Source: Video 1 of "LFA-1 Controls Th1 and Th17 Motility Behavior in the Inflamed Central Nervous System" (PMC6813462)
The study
The authors use two-photon microscopy in living, anaesthetised mice to film myelin-specific Th1 and Th17 cells in the subarachnoid space (SAS) of the lumbar spinal cord during experimental autoimmune encephalomyelitis (EAE), a model of multiple sclerosis, and to ask what role the integrin LFA-1 has there.

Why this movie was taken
It is part of the basic description of Th1 cells at the disease peak (clinical score 4), with no antibody applied. Th1 cells from 2D2 mice, whose T cell receptor recognises MOG35-55 peptide, were dye-labelled (blue) and injected intravenously into MOG35-55-immunised C57BL/6 mice 48 h before imaging. Red is Qdot 655, a tracer injected into the blood to show vessels. White lines are cell tracks; the yellow ring was added by the authors to mark an area for viewing the red tracer. One panel, a 3D rendering of z-stacks (28 planes, 2.5 µm apart), about 35-40 s between stacks, for about 30 min; clock printed. Scale bar 50 µm.

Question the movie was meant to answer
How do Th1 cells outside the vessels behave in the SAS over time, and what does the red tracer show about the vessel wall?

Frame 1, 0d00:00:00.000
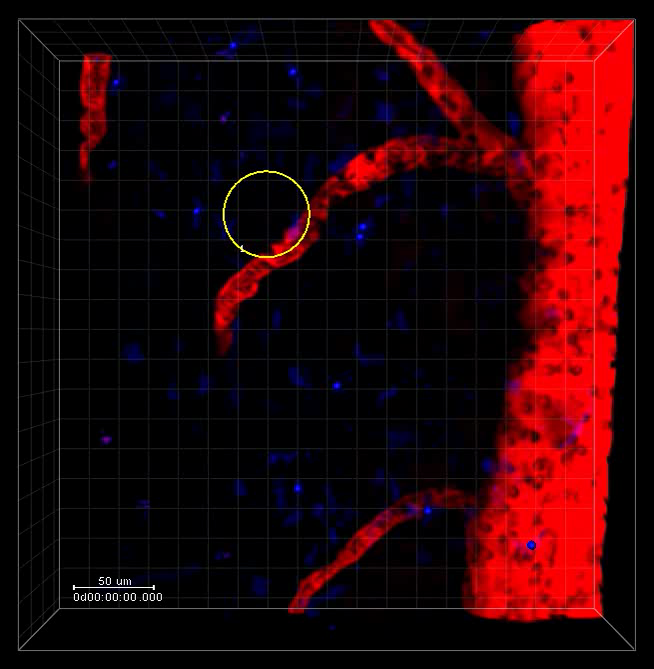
The system is the inflamed leptomeningeal space over the lumbar cord, where activated Th1 cells leave pial vessels and enter the cerebrospinal fluid-filled SAS. From other work, T cells are known to roll, arrest and crawl on the endothelium using selectins and integrins, then cross it. Outside, they search among meningeal macrophages and other antigen-presenting cells, and 2D2 cells that meet MOG peptide on MHC class II can slow down and be reactivated. The movie asks how these cells move once outside, and whether the vessel wall holds back Qdot 655, a particle far larger than small solutes.

At this first time point, Qdots fill a wide vessel, probably the dorsal vein, and its narrower branches. Rounded gaps of roughly cell size in the plasma label are probably unlabelled blood cells; those that stay put would be leukocytes adhering to inflamed endothelium. Many compact, dye-labelled Th1 cells already lie outside the vessels, some close to a branch, so extravasation largely preceded filming. Fainter irregular patches could be dim cells, autofluorescence or collagen signal. The ringed area beside a branch is essentially free of Qdots, so no obvious leak exists there yet. Motility cannot be judged from one frame.

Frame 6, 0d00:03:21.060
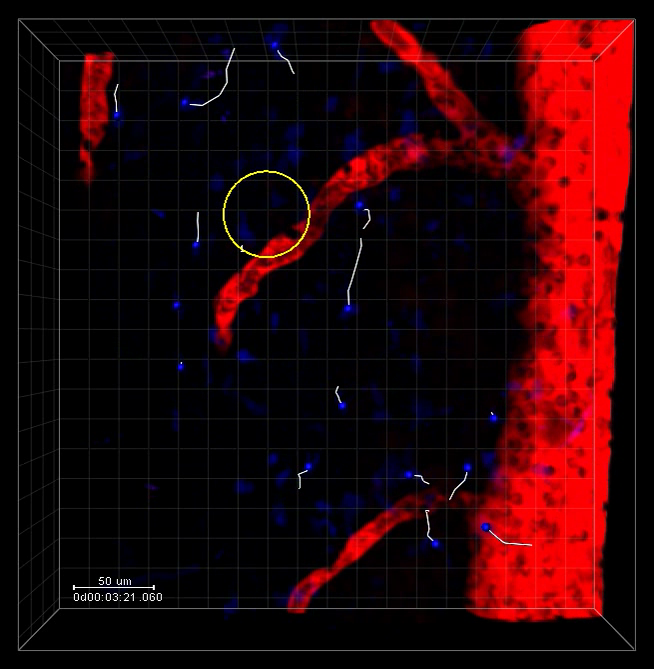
The extravasated Th1 cells are crawling actively through the SAS rather than drifting with CSF or tissue. Two that began side by side beneath the arched branch separated: one travelled about 45 µm away from the vessel (roughly 13 µm/min), while the other moved a shorter way toward it. Another turned along a path of about 50 µm, and a mid-field cell advanced only about 13 µm. Such uneven, stop-and-go paths fit actin-driven searching on the meningeal surface; slower cells may be contacting antigen-presenting cells, which are unlabelled here. Around the lower branch, tracked cells head in different directions, but none can be seen crossing its wall. In projection, the cell over the vein could be inside or above it.

The compact dots are probably tracking markers, so they do not show cell shape. The fainter patches change position between stacks, so many are probably moving dye-labelled cells rather than collagen, as I first allowed.

The ringed area remains free of Qdots, so no leak is detectable there yet.

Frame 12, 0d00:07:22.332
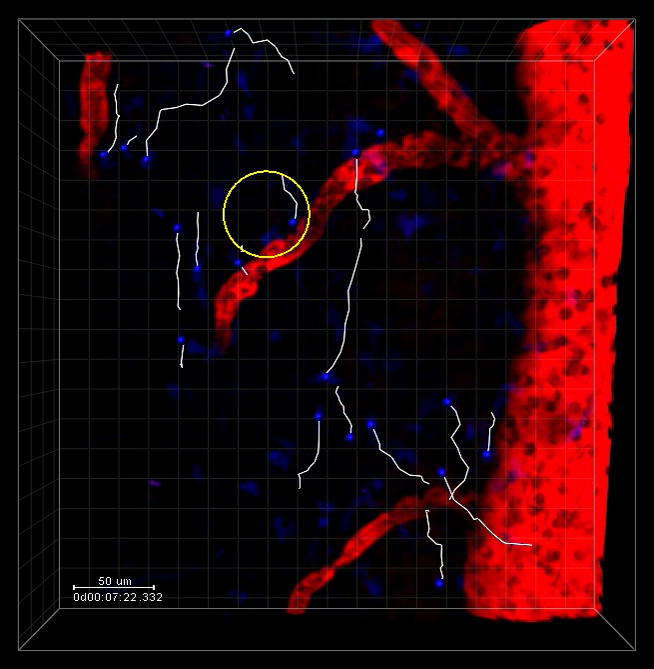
The Th1 cells keep patrolling the SAS, and most stay highly motile through the interval. Neighbours west of the arched branch run in opposite directions, one covering about 48 µm (12 µm/min), which argues against flow or tissue drift. Speed varies within single cells: one there barely moves for two minutes and then sets off, while the long-range cell slows after another 40 µm or so, perhaps at an antigen-presenting cell.

The cell over the vein hesitates near its margin, then speeds up across the lower branch and beyond. Passing over both outlines suggests crawling on the vessels' outer surfaces, though the projection cannot exclude exit from the vein. The cell that approached the arched branch now overlies it. Three cells gather near the small separate vessel, by chance or through a shared local cue.

One cell crawls through the ringed area to the branch, and another appears at the branch edge, where exit is possible but unproven. No Qdots accompany them, so the wall still shows no detectable leak there.

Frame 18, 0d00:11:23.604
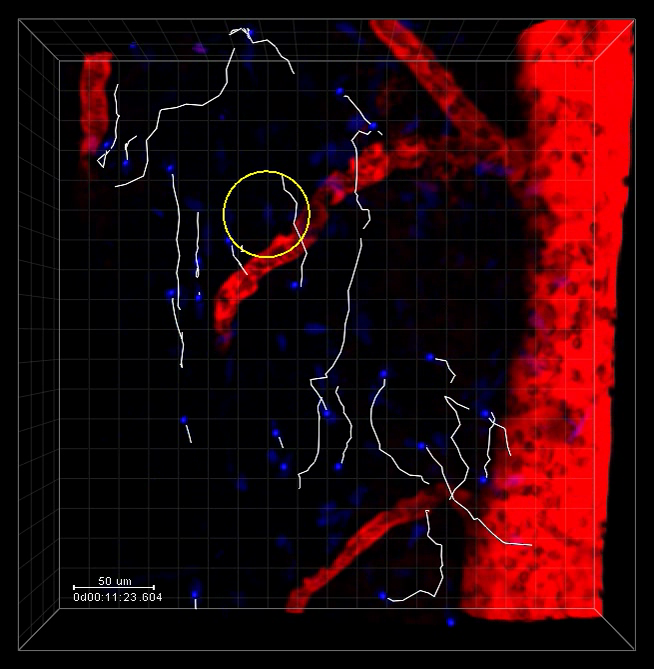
The Th1 cells are still searching the SAS, and several now turn back. The long-range cell that had slowed swings round and retreats, so its pause was a change of direction rather than a lasting arrest at an antigen-presenting cell. One cell by the small separate vessel also doubles back, so that gathering was loose. West of the arched branch, a second cell follows the first along almost the same line, which hints at a shared physical guide such as collagen or a trabecula.

The cell from the ringed area travels about 40 µm across the branch's outline and continues beyond, again consistent with crawling on the outer wall. The cell at the branch edge moves only about 15 µm away. Another is first tracked at the vein margin and heads into the SAS at roughly 12 µm/min; exit is possible but not shown.

Faint Qdot signal appears in the SAS between the two upper branches: it roughly doubles between 9:23 and 10:03 and is still there at 11:23, in patches that do not follow the vessel outlines. The neighbouring vessels do not shift sideways, so a small local leak is likely, although a change in depth cannot be excluded. The ring still lacks extravascular Qdots.

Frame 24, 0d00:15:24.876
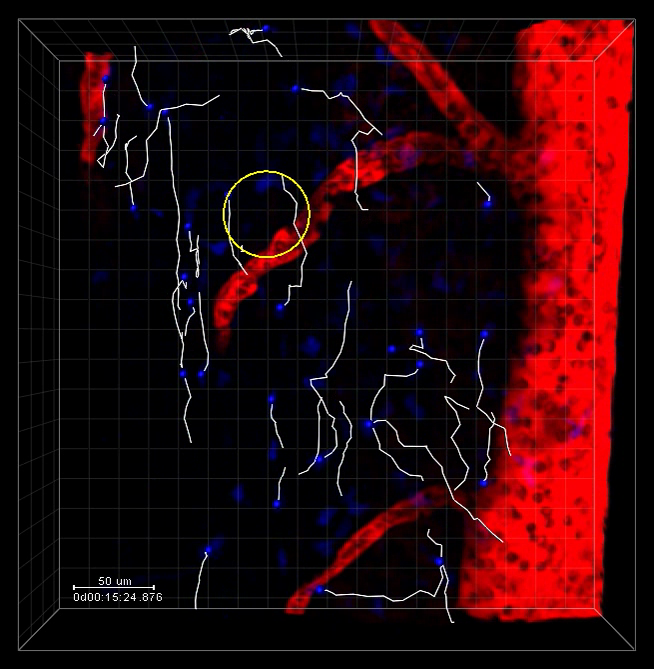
The Th1 cells keep searching the SAS, now with a clearer split between fast runs and local pauses. Cells west of the arched branch travel both ways along one narrow corridor, covering roughly 30-45 µm, which strengthens the idea of a shared fibre or trabecula and argues against CSF flow. A cell beside the vein runs about 50 µm parallel to its wall (12 µm/min), probably on the adventitial or pial surface, while another by the same wall hardly moves. Midway between the branches, one cell doubles back, another turns toward it and a third is newly tracked nearby; an unlabelled antigen-presenting cell could hold them there, but contact is not shown.

Beneath the arched branch, near its junction with the vein, a cell appears, pauses, then moves about 15 µm away. It may have just left the vessel, though a depth change is possible.

The cell from the branch edge skirts the ring without accompanying Qdots, so the wall there still shows no detectable leak.

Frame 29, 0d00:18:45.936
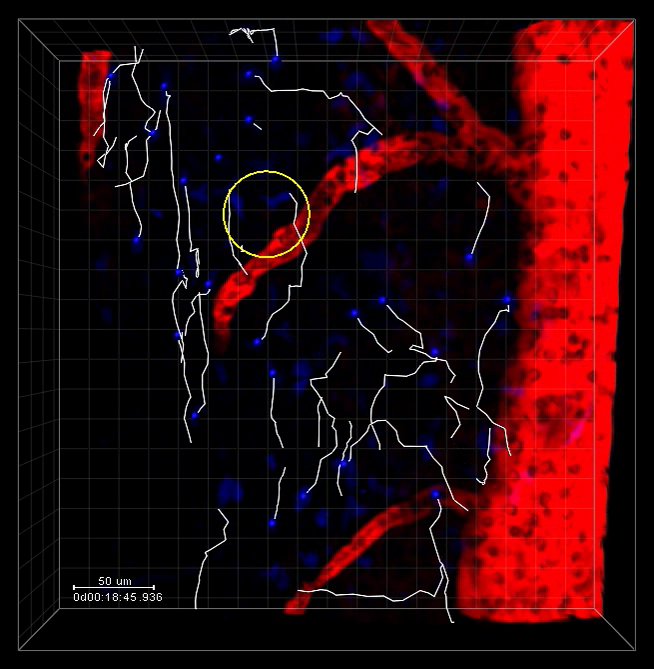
The Th1 cells keep moving between fast runs and local stops, and the group midway between the branches breaks up. Two of its members leave almost side by side, each covering about 30 µm in the same direction, while the third advances only about 12 µm. I earlier suggested an antigen-presenting cell might hold them there; for these two, any contact was too brief for stable arrest, and their parallel paths suggest a shared surface or fibre.

The cell beneath the arched branch now runs steadily into the SAS, about 35 µm at 10 µm/min, so it is free to migrate wherever it came from. The cell travelling along the vein reaches its margin and stalls for about a minute, perhaps adhering to the outer wall or a perivascular cell. Another crawls about 40 µm to overlie the lower branch. West of the arched branch, cells still move in opposite directions.

Dye-labelled cells occupy the ring, but Qdots do not appear outside the branch there, so that stretch of wall still shows no detectable leak. The faint Qdot patches between the upper branches persist, and a weak haze beside the vein has slowly brightened, which suggests slight seepage elsewhere.

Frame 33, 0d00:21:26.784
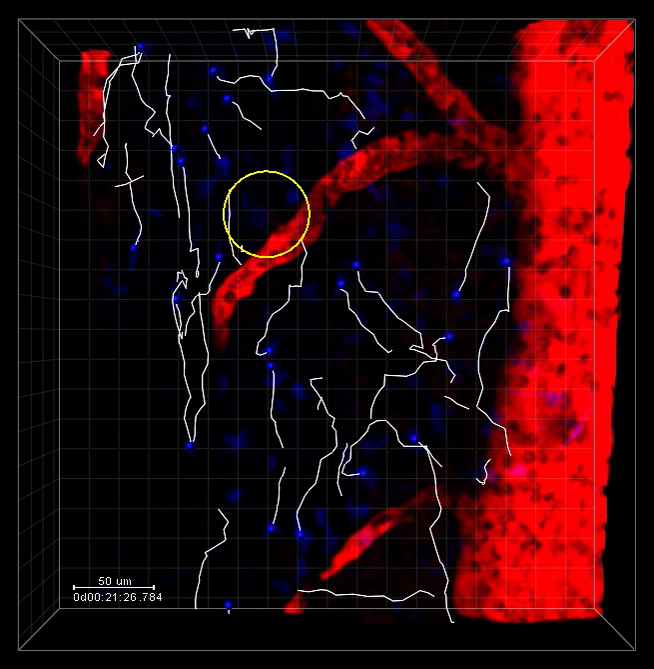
The Th1 cells are still patrolling, and the cell that overlay the lower branch gives the clearest sign of guided movement. It leaves the vessel, runs about 37 µm (14 µm/min) and follows much the same route, in the same direction, as the cell that came from the vein about ten minutes earlier. A fibre, a trabecula or a crawled-on surface probably guides both. The cell stalled at the vein margin resumes along the wall for about 24 µm, so its stop was temporary. The parallel pair continues away from the former group while the third again advances only about 13 µm, so pausing is a property of single cells or their local contacts.

Two bodies in the dye channel lie within the vein's outline. The rounded one barely shifts and may be a Th1 cell adhering to the endothelium or lying above the vein. The elongated one has kept the same branched form since 0:00, which suggests a resident cell, matrix or autofluorescence rather than a T cell.

Qdots thin out along the lower branch, through a depth shift or altered perfusion. The ring shows only a very faint wisp of tracer at the branch wall, too weak to call a leak.

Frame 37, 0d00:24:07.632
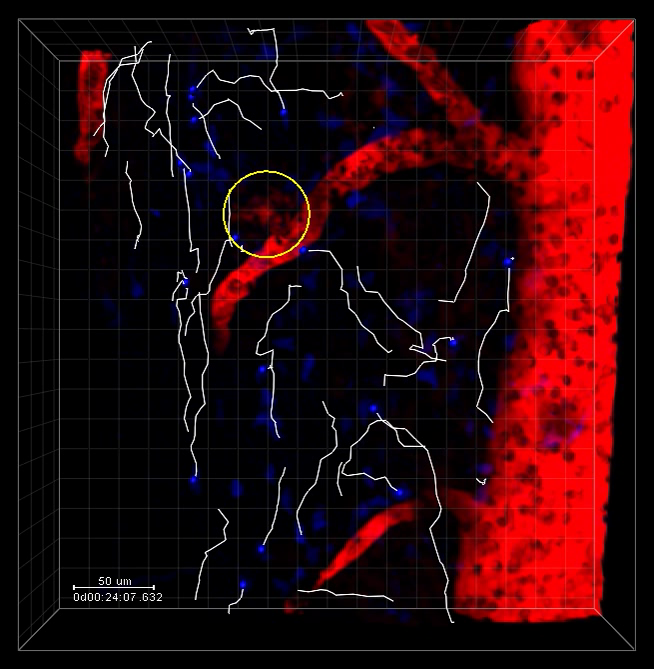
The vessel wall in the ringed area now loses its barrier locally. Apart from a very faint wisp at the branch wall, the ring holds no extravascular Qdots until 22:47, but by 23:27 a patchy cloud roughly 25-30 µm across lies beside the branch, and it persists, slightly weaker, at 24:07. Onset within one stack interval suggests a discrete opening, probably between endothelial cells, wide enough to pass nanocrystals. The sudden, confined signal argues against a depth shift; laser injury cannot be excluded. The cloud is much brighter than the patches between the upper branches.

One tracked Th1 cell reached the ring's edge before the leak and stays there; another, from the parallel pair, runs about 40 µm to the opposite wall. A dimmer, untracked dye-labelled cell moves from mid-ring to the branch margin by 23:27 and overlies the branch by 24:07. It approaches from the SAS side and its depth is unknown, so it coincides with the leak but need not have caused it. Leukocytes can cross endothelium without plasma leakage [PMC4737874], so crossing alone would not explain the cloud.

Elsewhere Th1 cells keep crawling, while the one by the vein stalls again. The lower branch stays bright near its root, but its far end loses tracer from 22:47.

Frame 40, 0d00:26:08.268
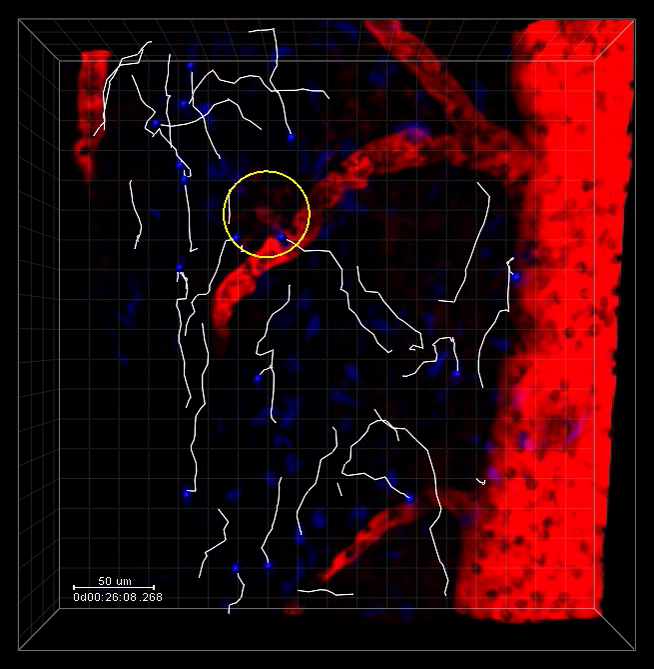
The leak is not growing: the Qdot cloud beside the branch has weakened in every stack since it appeared, falls to a little over half its initial strength by 26:08, and breaks into faint patches. A widening gap should have kept adding tracer, so the opening has probably narrowed or resealed, with Qdots spreading into the CSF or being taken up by unlabelled phagocytes. Depth shift could add to the fading.

The Th1 cell from the parallel pair now crosses the branch's outline, about 16 µm, onto the leaking side. It arrives after the leak began, so its crossing did not cause it. The dimmer, untracked cell drifts across the branch's outline the other way, toward the side away from the leak. The cell at the ring's edge stays in place, perhaps held by a local contact.

The tracked population slows, averaging about 5.5 µm/min in this interval against about 7 µm/min before, and the stalled cell by the vein edges about 11 µm onto its margin. Within the vein's outline, one dye-labelled body shifts about 15 µm in small steps. That pace fits crawling, inside or above the vein, and is far too slow for blood flow. The elongated, branched structure there does not change.

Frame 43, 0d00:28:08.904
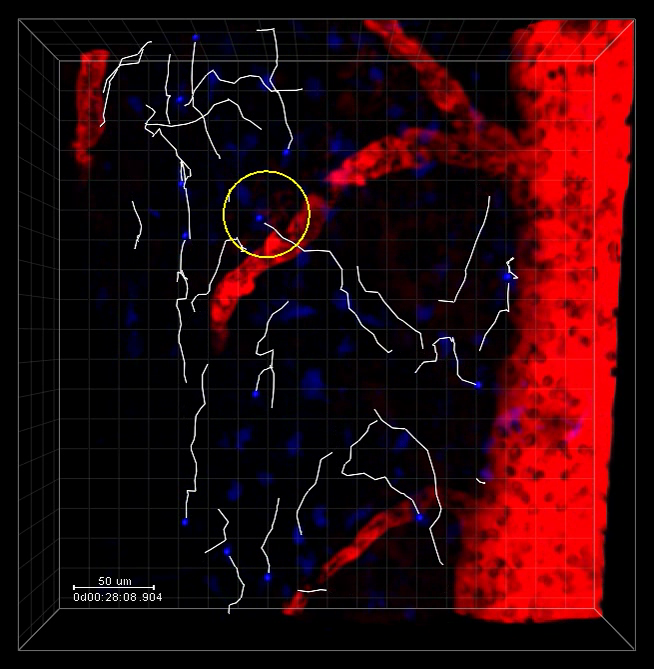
The wall beside the ringed branch appears to be holding again: the Qdot cloud keeps fading, to about 30% of its initial strength by 28:08, while the branch next to it still carries tracer. With Qdots still in the blood, a gap that stayed open should have renewed the cloud, so I favour a transient opening that closed or narrowed, followed by dispersal or uptake of the leaked particles.

The Th1 cell from the parallel pair moves another 18 µm or so into the former leak area, which is therefore still passable to T cells; nothing shows that the leak attracted it.

Other tracked cells still move slowly, mostly 8-20 µm in two minutes. West of the branch, two approach each other along the shared corridor, again excluding bulk flow. The cell at the vein margin only shifts back about 5 µm, so its stop is lasting longer. The third cell of the former group advances about 15 µm toward the vein.

Just upstream of the ring, the branch's Qdot column has been dim in most stacks since about 24:47 and looks interrupted at 28:08, with dye-labelled signal nearby; cell obstruction or a depth shift could explain this.

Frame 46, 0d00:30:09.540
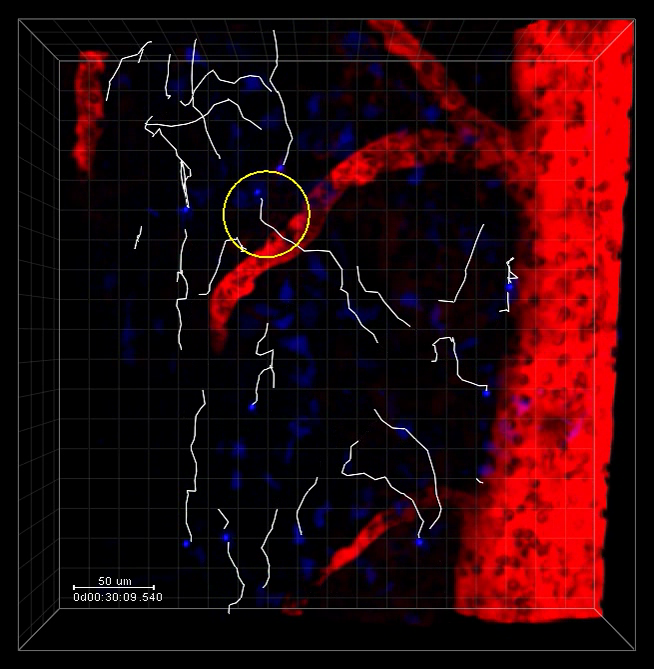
The ringed vessel wall holds through the end of the movie. The cloud drops to about 15% of its initial strength by 28:49 and does not return, although the branch beside it stays filled. Tracer was therefore available to leak, which supports a brief opening that closed or narrowed. The interrupted stretch just upstream refills gradually but remains dim, with dye-labelled signal over it, so a cell within or above the branch may narrow or hide the plasma there.

The Th1 cell in the former leak area moves on about 16 µm, mostly in the first part of the interval, so the site does not trap it. Another approaches the ring by about 10 µm. The cell at the vein margin shifts only about 6 µm back along its own path; local adhesion or an unlabelled antigen-presenting cell may hold it. One cell crosses the lower branch's outline and keeps going, again without visible leakage.

Over 30 minutes, the Th1 cells mostly searched the SAS in runs and pauses. The ringed leak was strong, local and transient. Fainter tracer between the upper branches lasts to the end, and a weak haze within about 90 µm of the vein has roughly doubled while more distant SAS stays dark, which fits slow seepage. The cause of each remains unproven.

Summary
During peak EAE, Th1 cells occupy the inflamed SAS, where they probably search for antigen-presenting cells around pial vessels with a weakened barrier. Most are already outside the vessels at 0:00, so extravasation largely preceded filming. Until 24:07 the tracked cells average 7-8 µm/min, with runs of about 10-14 µm/min broken by pauses and reversals. Neighbours move in opposite directions, so neither CSF flow nor tissue drift carries them. Cells repeatedly pass across the outlines of branches, probably along their outer walls. After 24:07 the average falls to about 6 µm/min and fast runs become rarer, but fewer cells are tracked and only about half of those followed across this time slow down. One stays at the vein margin to the end; antigen contact could explain that stop, but its partner would be unlabelled.

The wall leaks Qdot 655 in more than one way. Faint tracer appears between the upper branches at 10:03 and persists, and a weak haze near the vein roughly doubles over 30 minutes while distant SAS stays dark. At 23:27 a much brighter cloud, 25-30 µm across, appears beside the ringed branch. It weakens at once, is at about 30% by 28:08 and 15% by 28:49, and has not returned at 30:09, although the branch remains filled. That opening therefore probably narrowed or closed.

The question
The movie answers the question partly. It clearly shows that extravascular Th1 cells patrol the SAS by active, stop-and-go crawling in varied directions (3:21-24:07, with examples at 11:23 and 18:45); later slowing is modest and uneven. It also shows a strong, brief escape of Qdots beside the ringed branch (23:27-28:08), which points to a temporary loss of barrier there, and fainter extravascular tracer elsewhere, which fits smaller or slower leaks. Leakage of a blood tracer from pial vessels at disease peak is known from other EAE work [PMC10151683]. The movie does not show what opened the wall. The tracked cell that crosses the branch's outline arrives after the leak began; an untracked Th1 cell reaches the wall from the SAS side as the leak appears, but its depth and role are unknown. Crossing between blood and SAS, antigen contact and LFA-1 dependence cannot be judged here.

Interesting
1. Th1 cells west of the arched branch reuse one narrow corridor in both directions (7:22-28:08), and near the lower branch one cell repeats another's route in the same direction (21:26). Collagen fibres or trabeculae may guide them. I am fairly confident of the shared routes, but not of their substrate. Second-harmonic imaging, with laminin or fibroblast labelling, could identify it.

2. The ringed leak appears within one stack interval and fades over about five minutes. Brief, local leaks also occur in inflamed muscle venules [PMC5976979], yet leukocytes can cross endothelium without plasma leakage [PMC4737874], so a crossing cell is not a sufficient explanation. In the paper's Th17 movie, which shows the same vessels, clock and leak, one Th17 cell moves from over the branch just upstream to the ring's edge as the leak begins; this is a coincidence in time, not a shown cause. I am confident in the transient leak, with low confidence in its cause. Faster imaging with VE-cadherin and neutrophil or monocyte reporters, a second tracer injected after fading, and lower laser power would test this.

3. An elongated, branched structure about 30 µm long lies within the vein's outline and keeps its shape from 0:00 to 30:09. That rigidity argues against a Th1 cell; a perivascular macrophage, matrix or autofluorescence is more likely. Its persistence is clear; its identity and depth are not. Orthogonal sections, macrophage and endothelial reporters, and imaging before T cell transfer could separate these.

